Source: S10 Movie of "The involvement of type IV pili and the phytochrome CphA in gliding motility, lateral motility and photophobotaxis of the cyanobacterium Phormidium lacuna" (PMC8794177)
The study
The authors insert a kanamycin resistance cassette into genes of the type IV pilus apparatus and into a phytochrome gene of Phormidium lacuna (strain HE10DO), and compare the mutants with wild type for movement on agar, movement in liquid and response to light.

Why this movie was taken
It belongs to a set with one movie per strain in liquid medium. This one is the pilT mutant; PilT is the proposed ATPase motor for pilus retraction. Filaments were treated with a rotating knife (Ultraturrax), which separates and shortens them, and placed in a Petri dish of liquid f/2 medium without agar or antibiotic. Single view, light microscope with camera, 10x objective; no fluorescent marker is mentioned. Recorded directly, not as time lapse; the methods give 30 s per recording. No clock or scale bar is visible in the first and last frames, and no pixel size is stated.

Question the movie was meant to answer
Do pilT filaments move in liquid medium, in particular sideways (perpendicular to the filament axis), and if so, how much?

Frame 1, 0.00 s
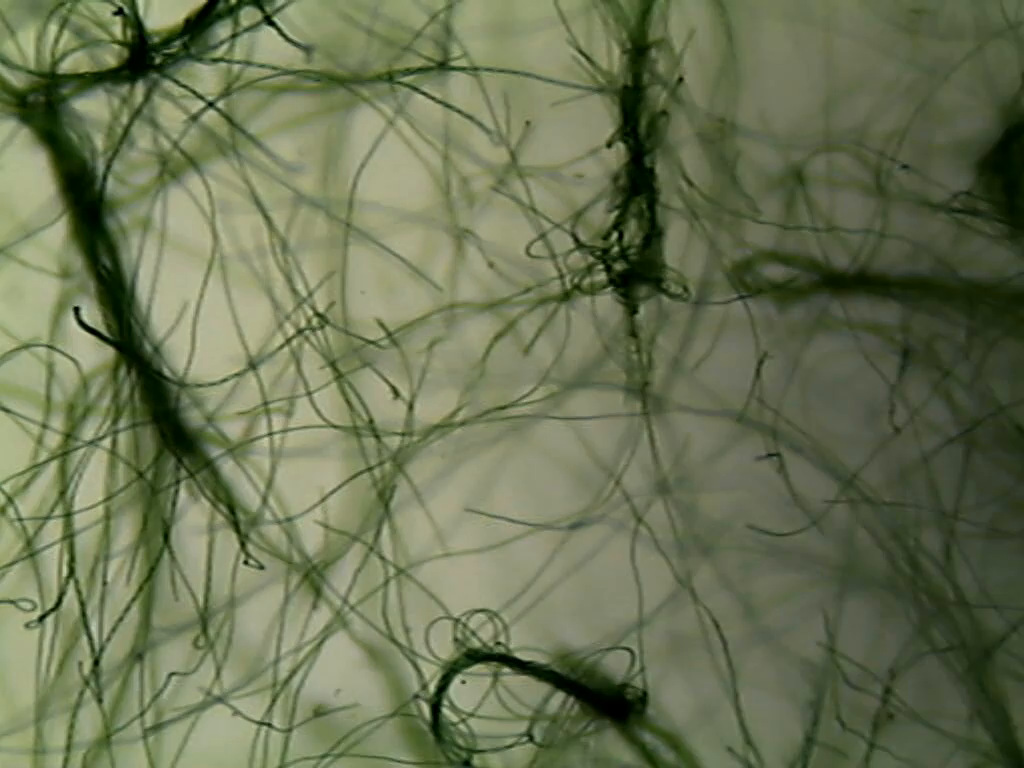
Each thread is one *Phormidium lacuna* filament, a chain of cells joined end to end that can only move as a unit; chlorophyll and phycobilins absorb light and make it dark without any label. In related filamentous cyanobacteria, gliding on surfaces depends on type IV pili: PilB drives pilin assembly so the fibre extends and sticks, then PilT is thought to disassemble it, so that retraction pulls the cell forward. Without PilT, pili may still extend and adhere but should not retract with force. In liquid there is no agar to pull against, so a filament could get traction only from its neighbours, the dish or secreted slime. The test is therefore whether these mutants still move, especially sideways, and whether any motion is active rather than drift or elastic recoil.

At the start, the filaments form a loose three-dimensional mesh, many of them above or below the focal plane. Although the knife treatment should have separated them, many lie side by side in thick cables with free ends splaying out, and some curl into loops at the bundle ends. They evidently cohere and bend easily, perhaps through slime or unretracted pili, though incomplete dispersal would look the same. A single frame cannot show whether any are moving.

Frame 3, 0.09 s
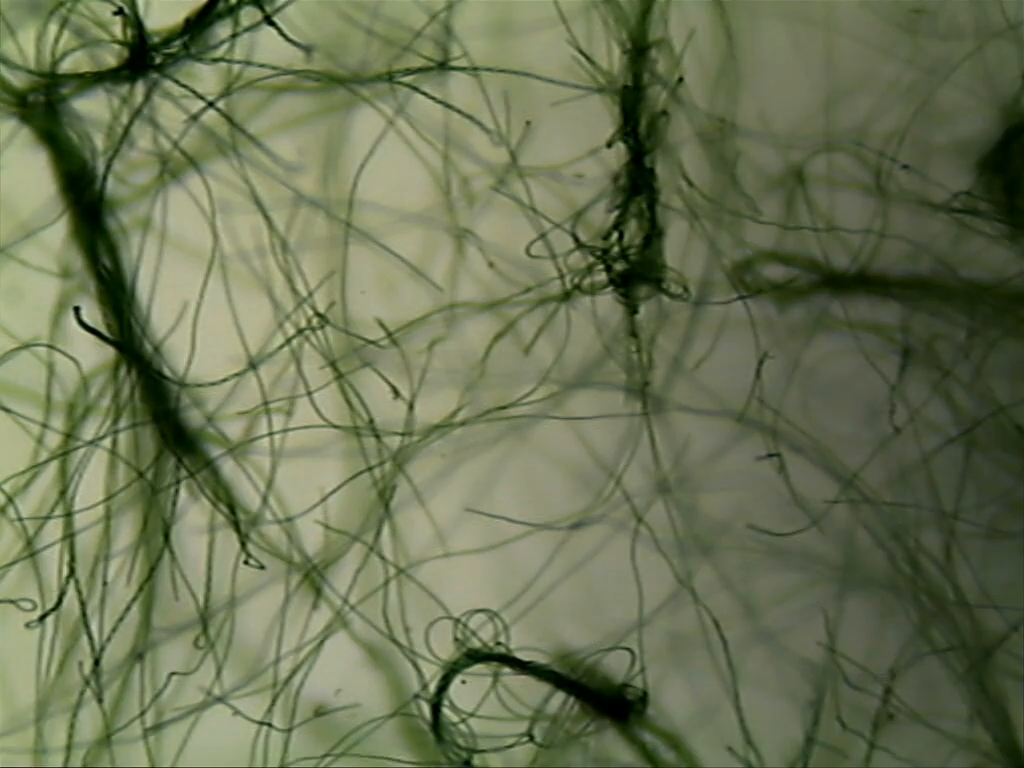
The filaments did not visibly move in this interval: free ends, end loops, crossings between neighbours and the thick cables all keep their positions and curvature. That says little yet about the *pilT* motor. Gliding filamentous cyanobacteria typically travel at up to a few micrometres per second, so even an active filament would advance well under a micrometre in 0.09 s, probably too little to see at this magnification.

The stillness does argue against faster passive motion at this moment. A strong current would carry loose filaments and bundles along together, and a bent filament snapping free from a neighbour could recoil within a fraction of a second; neither is seen. The mesh is therefore a steady baseline, and sideways displacement of individual filaments against their neighbours would be the informative sign over the coming seconds.

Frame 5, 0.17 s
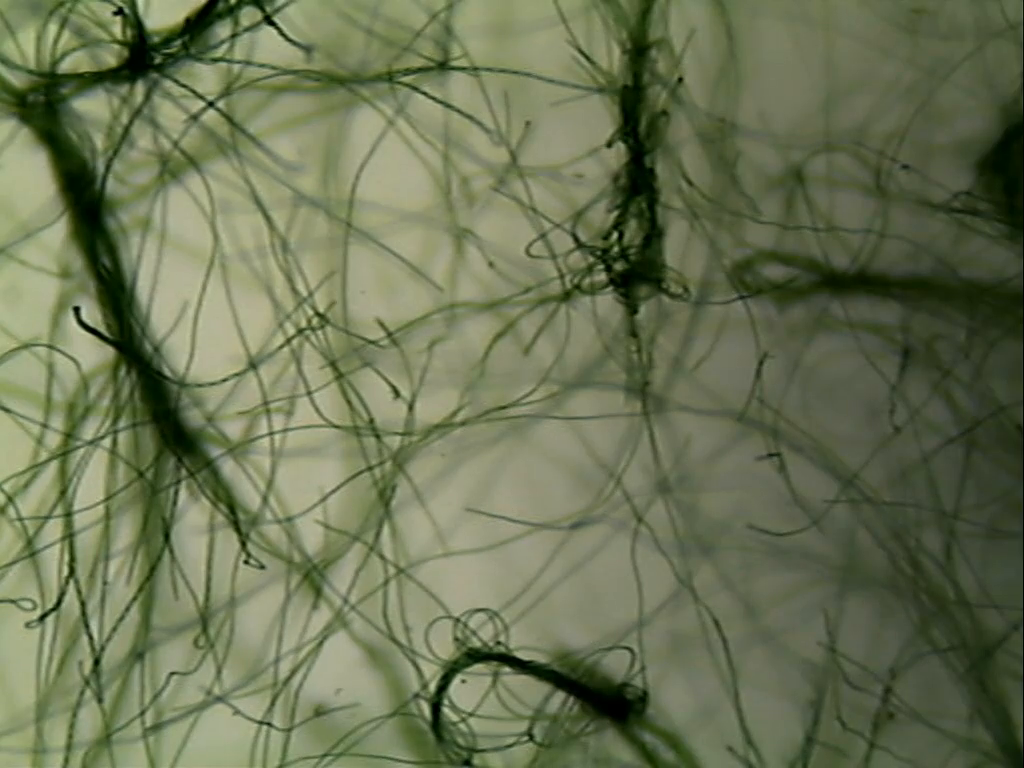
The *pilT* filaments still show no visible movement. Even the free ends that project into open liquid, where neighbours constrain them least, keep their position and curvature, as do the end loops and the crossings between filaments. Slight differences in sharpness and shading affect the whole field without shifting any filament against its neighbours, so they do not indicate motility.

After 0.17 s in total, this still cannot separate a missing retraction motor from normal slow gliding, which would probably cover less than a micrometre in that time. It does show that the free ends are not whipping or trembling visibly. That fits filaments many cells long, probably too stiff and too strongly damped by the water for thermal motion to bend them noticeably at this magnification. If a filament later sweeps sideways while its neighbours stay still, random thermal jitter would be an unlikely cause, though local flow or release of stored bending would remain possible.

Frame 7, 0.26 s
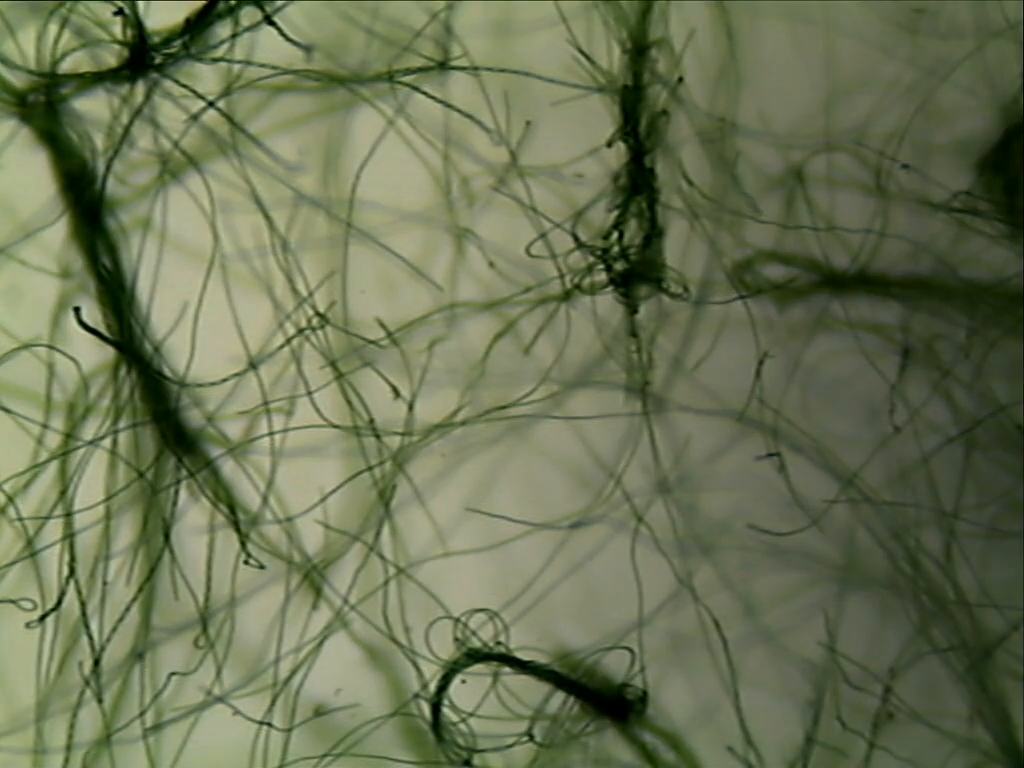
The *pilT* filaments again did not visibly move. Beside the thick cable, the short dark strand that bends away from it keeps its angle and tip position, and the thinner filaments crossing nearby keep the same intersections, with no sideways shift against their neighbours. At 0.26 s in total, slow gliding could still go undetected, so this does not yet show what loss of the retraction motor does.

The dark strand continues across the cable as a thinner thread with a beaded, rope-like look, so it is probably two or more filaments wound around each other. In some gliding relatives, filaments rotate as they advance and can wind together this way, but growth in a crowded culture or stirring by the knife could also do it, so the twist is not evidence of motility here. Wound filaments would hold each other by friction and adhesion, which could also limit sideways movement whether or not the pili can retract.

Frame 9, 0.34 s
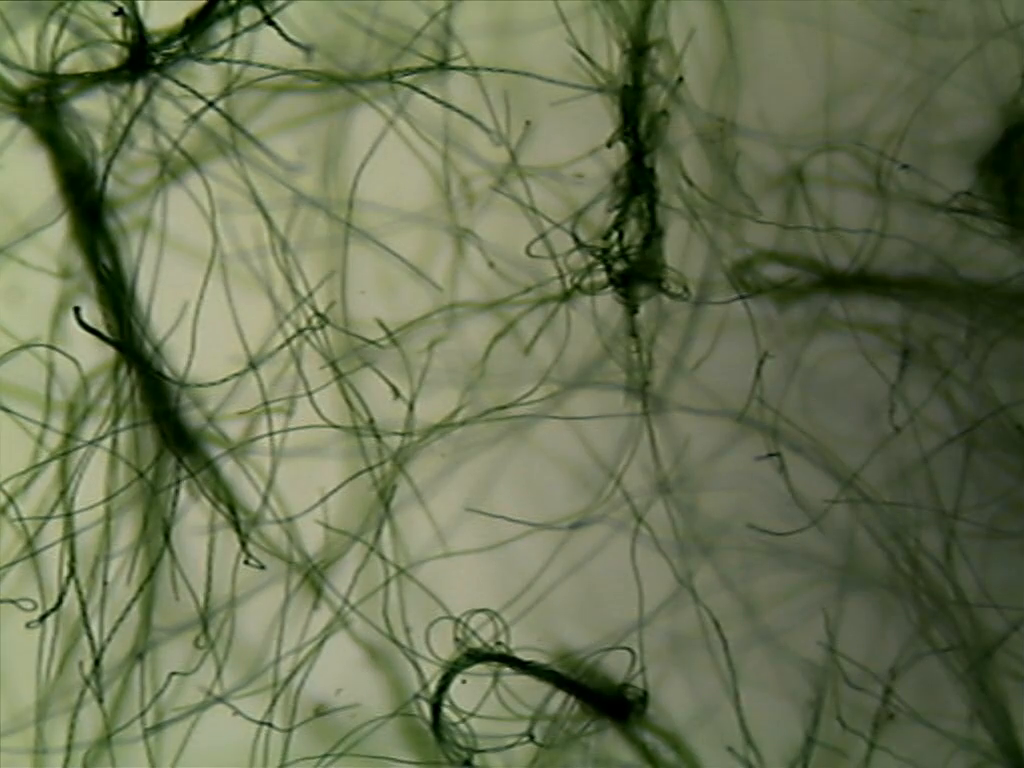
The *pilT* filaments still did not visibly move. Below the thick cable, the splayed free ends, the small closed loops and the crossings between filaments all keep their shape and place, with no neighbour shifting sideways past another. At 0.34 s in total, slow gliding would still probably go unseen, so the effect of losing the retraction motor remains open.

Several of these loops sit at the end of a thicker, rope-like stem, which suggests a single filament that has folded back and wound around itself, as a twisted elastic thread does. Such twist could come from rotation during earlier gliding, from growth with the ends held, or from the knife treatment; the mutation makes the first less likely if gliding needs PilT. The loops neither tighten nor unwind here, so any stored twist is probably balanced by bending stiffness and by adhesion or friction between the wound strands.

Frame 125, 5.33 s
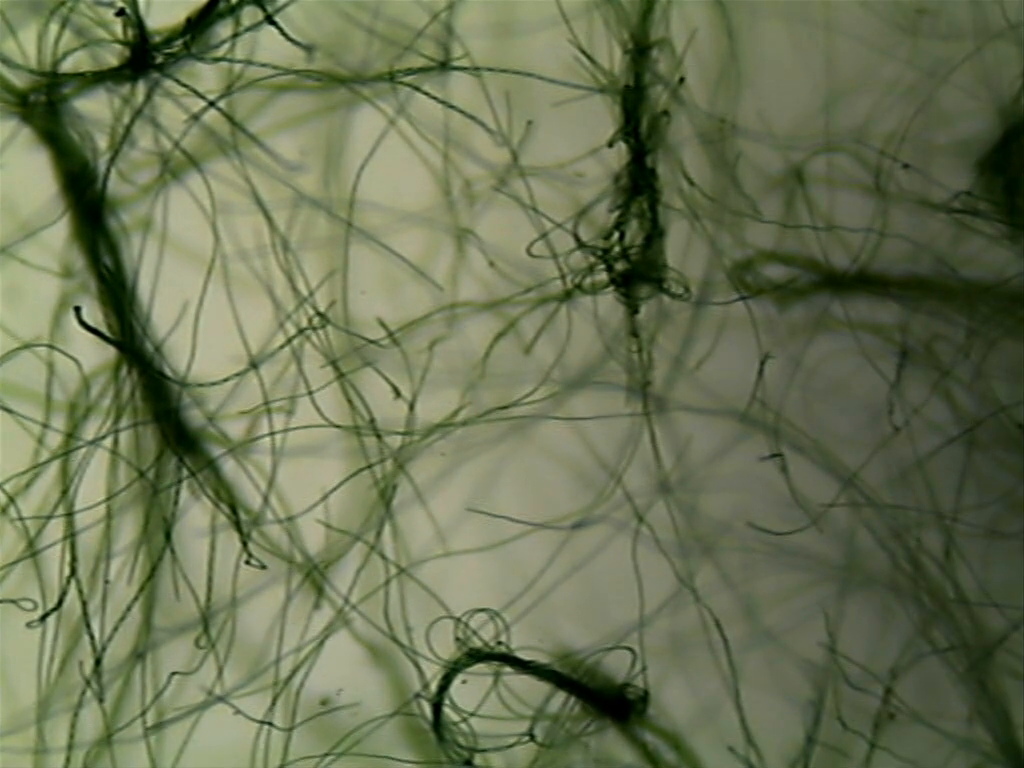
The *pilT* filaments remain almost still after 5 s, and this is the first interval long enough to be informative. *P. lacuna* on plastic glides at about 50 to 130 µm per minute, faster in the dark (PMC13383048), so a motile filament would have travelled roughly 4 to 11 µm, probably a filament width or more. Yet the splayed tips below the thick cable, the dark strand's hooked end and the end loops keep their place, and the tips in open liquid and the crossings shift by about half a filament width at most. Tips matter most, because a uniform filament sliding along its own axis would otherwise look unchanged.

This is what one would expect if force-producing pilus retraction needs PilT, with pili perhaps still holding neighbours together. It is not proof: entanglement, injury by the knife or a resting phase could also keep filaments still, slower creeping could be missed, and only wild type under the same conditions can tie the stillness to the mutation. The unchanged loops and bends suggest little current and no large elastic relaxation so far.

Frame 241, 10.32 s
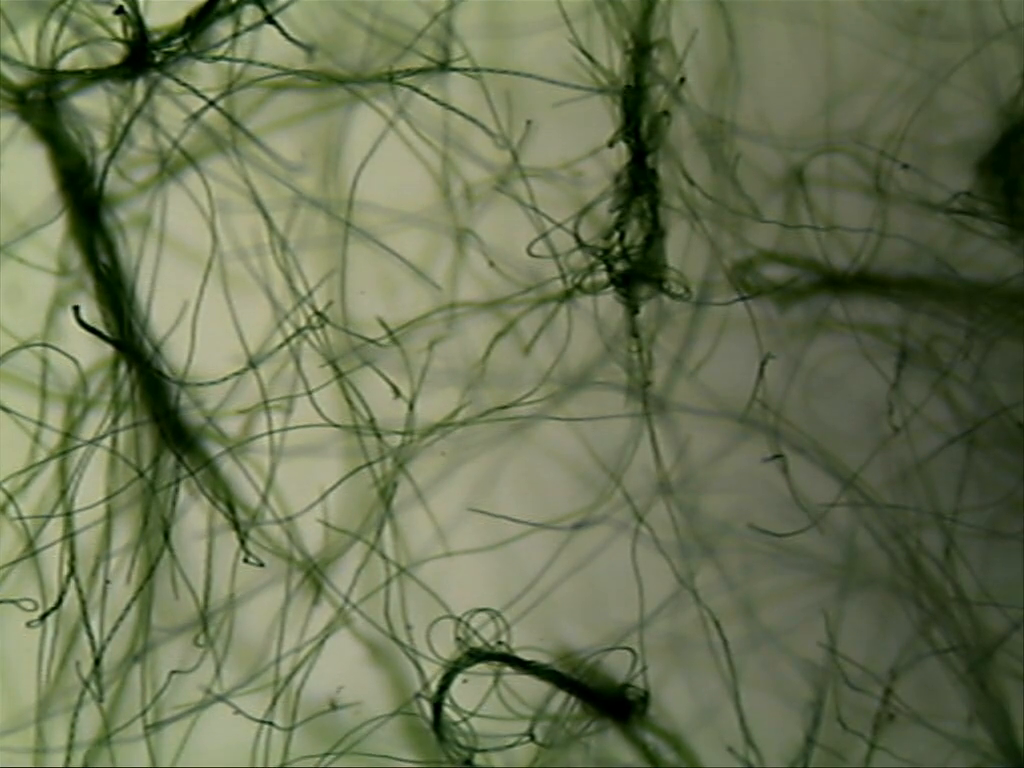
One deep, out-of-focus group of *pilT* filaments beside the thick cable now shifts sideways, while the mesh around it stays nearly in place. The shift starts abruptly at about 6.2 s, covers most of its distance within 2 s, then slows, reaching two to three widths of a sharp filament by the end of the interval. The focused arch and the straight filaments crossing over it move by less than a quarter of a width, and only the nearby splayed filaments show a slight jolt at the same moment, so neither a stage movement nor a field-wide current explains it. A sudden start followed by slowing suggests that a contact gave way and a bent filament relaxed against the drag of the water; a brief active pull or a local current is not excluded.

Elsewhere the hooked strand, the splayed tips and the end loops hold their places. An S-shaped, focused filament between the cable and the middle of the mesh has begun to swing sideways, so far by less than one width. In the unicellular cyanobacterium *Synechocystis*, loss of PilT1 leaves cells with excess pili that aggregate more strongly (PMC6755745), so unretracted pili could both remove the pulling force and help hold these cables. The movie does not show pili, and entanglement alone could also restrain the filaments.

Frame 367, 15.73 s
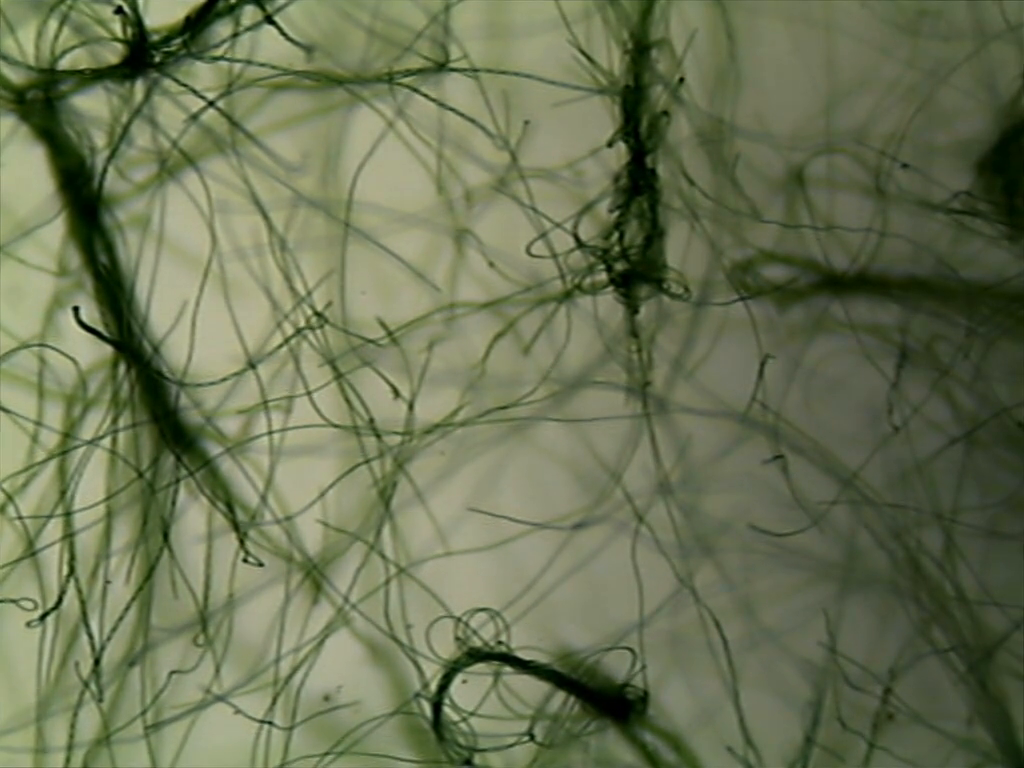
Two focused *pilT* filaments now move sideways relative to their neighbours. The S-shaped filament beside the cable swings by nearly one more width, mostly before about 12 s, and its displacement since the start reaches about one and a half widths. Its end toward the cable stays put while the rest moves, so it bends about a holding point and does not glide along its axis. Near the top of the mesh, a thin filament hanging from a star-shaped junction shifts sideways by about one width and then slows. The deep group beside the cable has almost stopped.

The rest of the mesh holds to about half a width, and it does not tighten: the open gaps stay open and slack coils are not drawn in, as would be expected if many pili were pulling neighbours together. Motion limited to a few loosely held filaments, slow and pivoting on one end, looks more like stored bending being released, or weak flow acting on free stretches, than like general motor activity. That fits loss of PilT-driven retraction, but a weak active pull on single filaments would look much the same.

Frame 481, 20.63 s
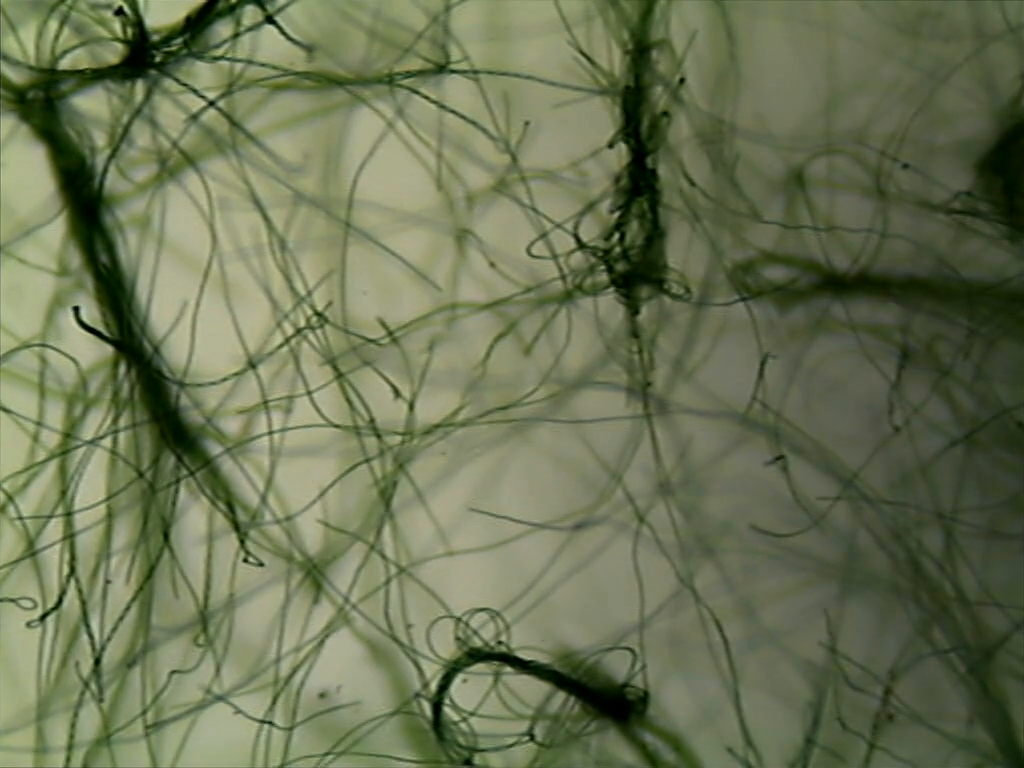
The *pilT* filaments that had been moving now almost stop. The S-shaped filament and the deep group beside the cable each add about a quarter to a third of a filament width over 5 s, and the thin filament hanging from the star-shaped junction stays at its new position. The hooked strand, the loose coils and the lone tips shift by less than that or about as much. Such a shared slowdown is what relaxing filaments would show as they approach a new mechanical balance; gliding filaments would be expected to keep travelling or to reverse.

The larger arcs spanning the gaps give separate evidence about sideways motion. If a filament pushed along its axis while part of it was held by neighbours, it should buckle and bulge sideways; if it pulled, the arc should flatten. Most arcs keep their curvature, so neither force is evident in them. Only the S-shaped filament has clearly changed its course since the start, and it remains displaced. This supports a loss of useful retraction in most of the field, although tight adhesion or unhealthy filaments could still explain it without the wild-type comparison.

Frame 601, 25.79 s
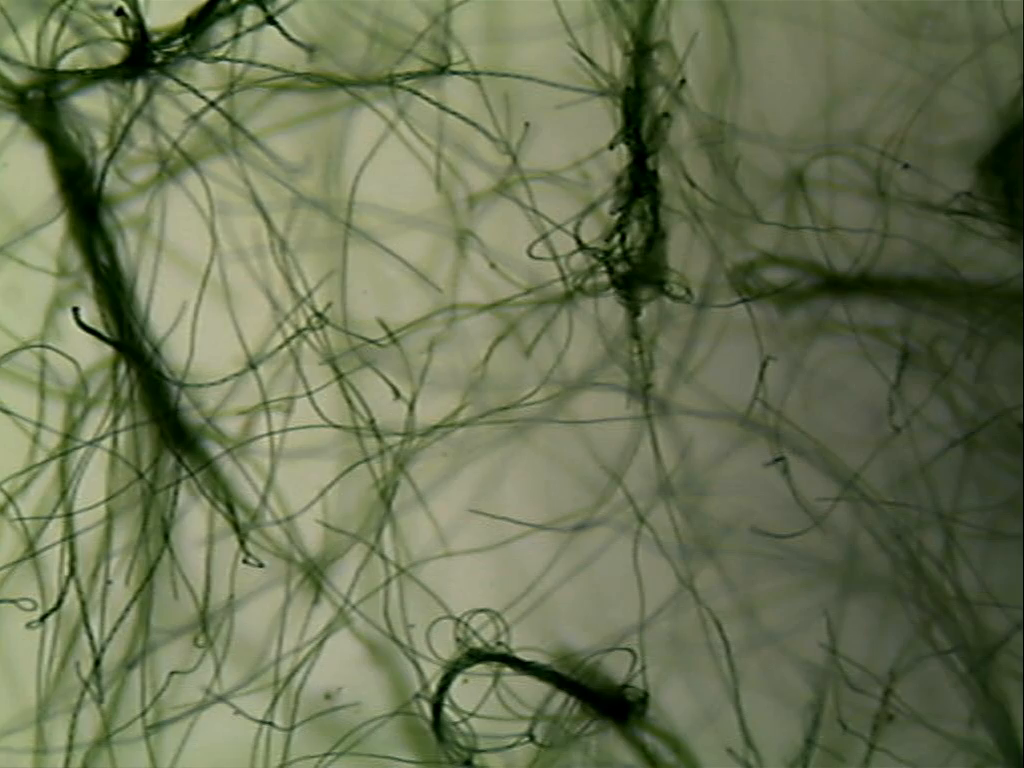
The *pilT* mesh remains largely still, with one small exception. The S-shaped filament slips back by about a third of a width around 22 to 23 s, then resumes its slow sideways swing, so it gains little over the interval. Its close neighbours do not share the backward step. A filament sticking, slipping and sticking again at a crossing would behave this way; a reversing motor could too, but the end toward the cable still does not travel along its own axis. The hooked strand, the coils around the tangled bundle and the hanging filament change by less than about a third of a width.

Slime secretion has been proposed to drive gliding in *Phormidium*, where speed on agar peaks just after each reversal and then declines (PMC4284469). Such a drive might need a firm surface, so stillness in liquid says little about it. The filaments keep their pigment, which argues against gross bleaching but does not prove they are healthy, so the wild-type comparison remains decisive. For this field the answer to the movie's question is that sideways movement occurs in a few filaments, slowly and over short distances.

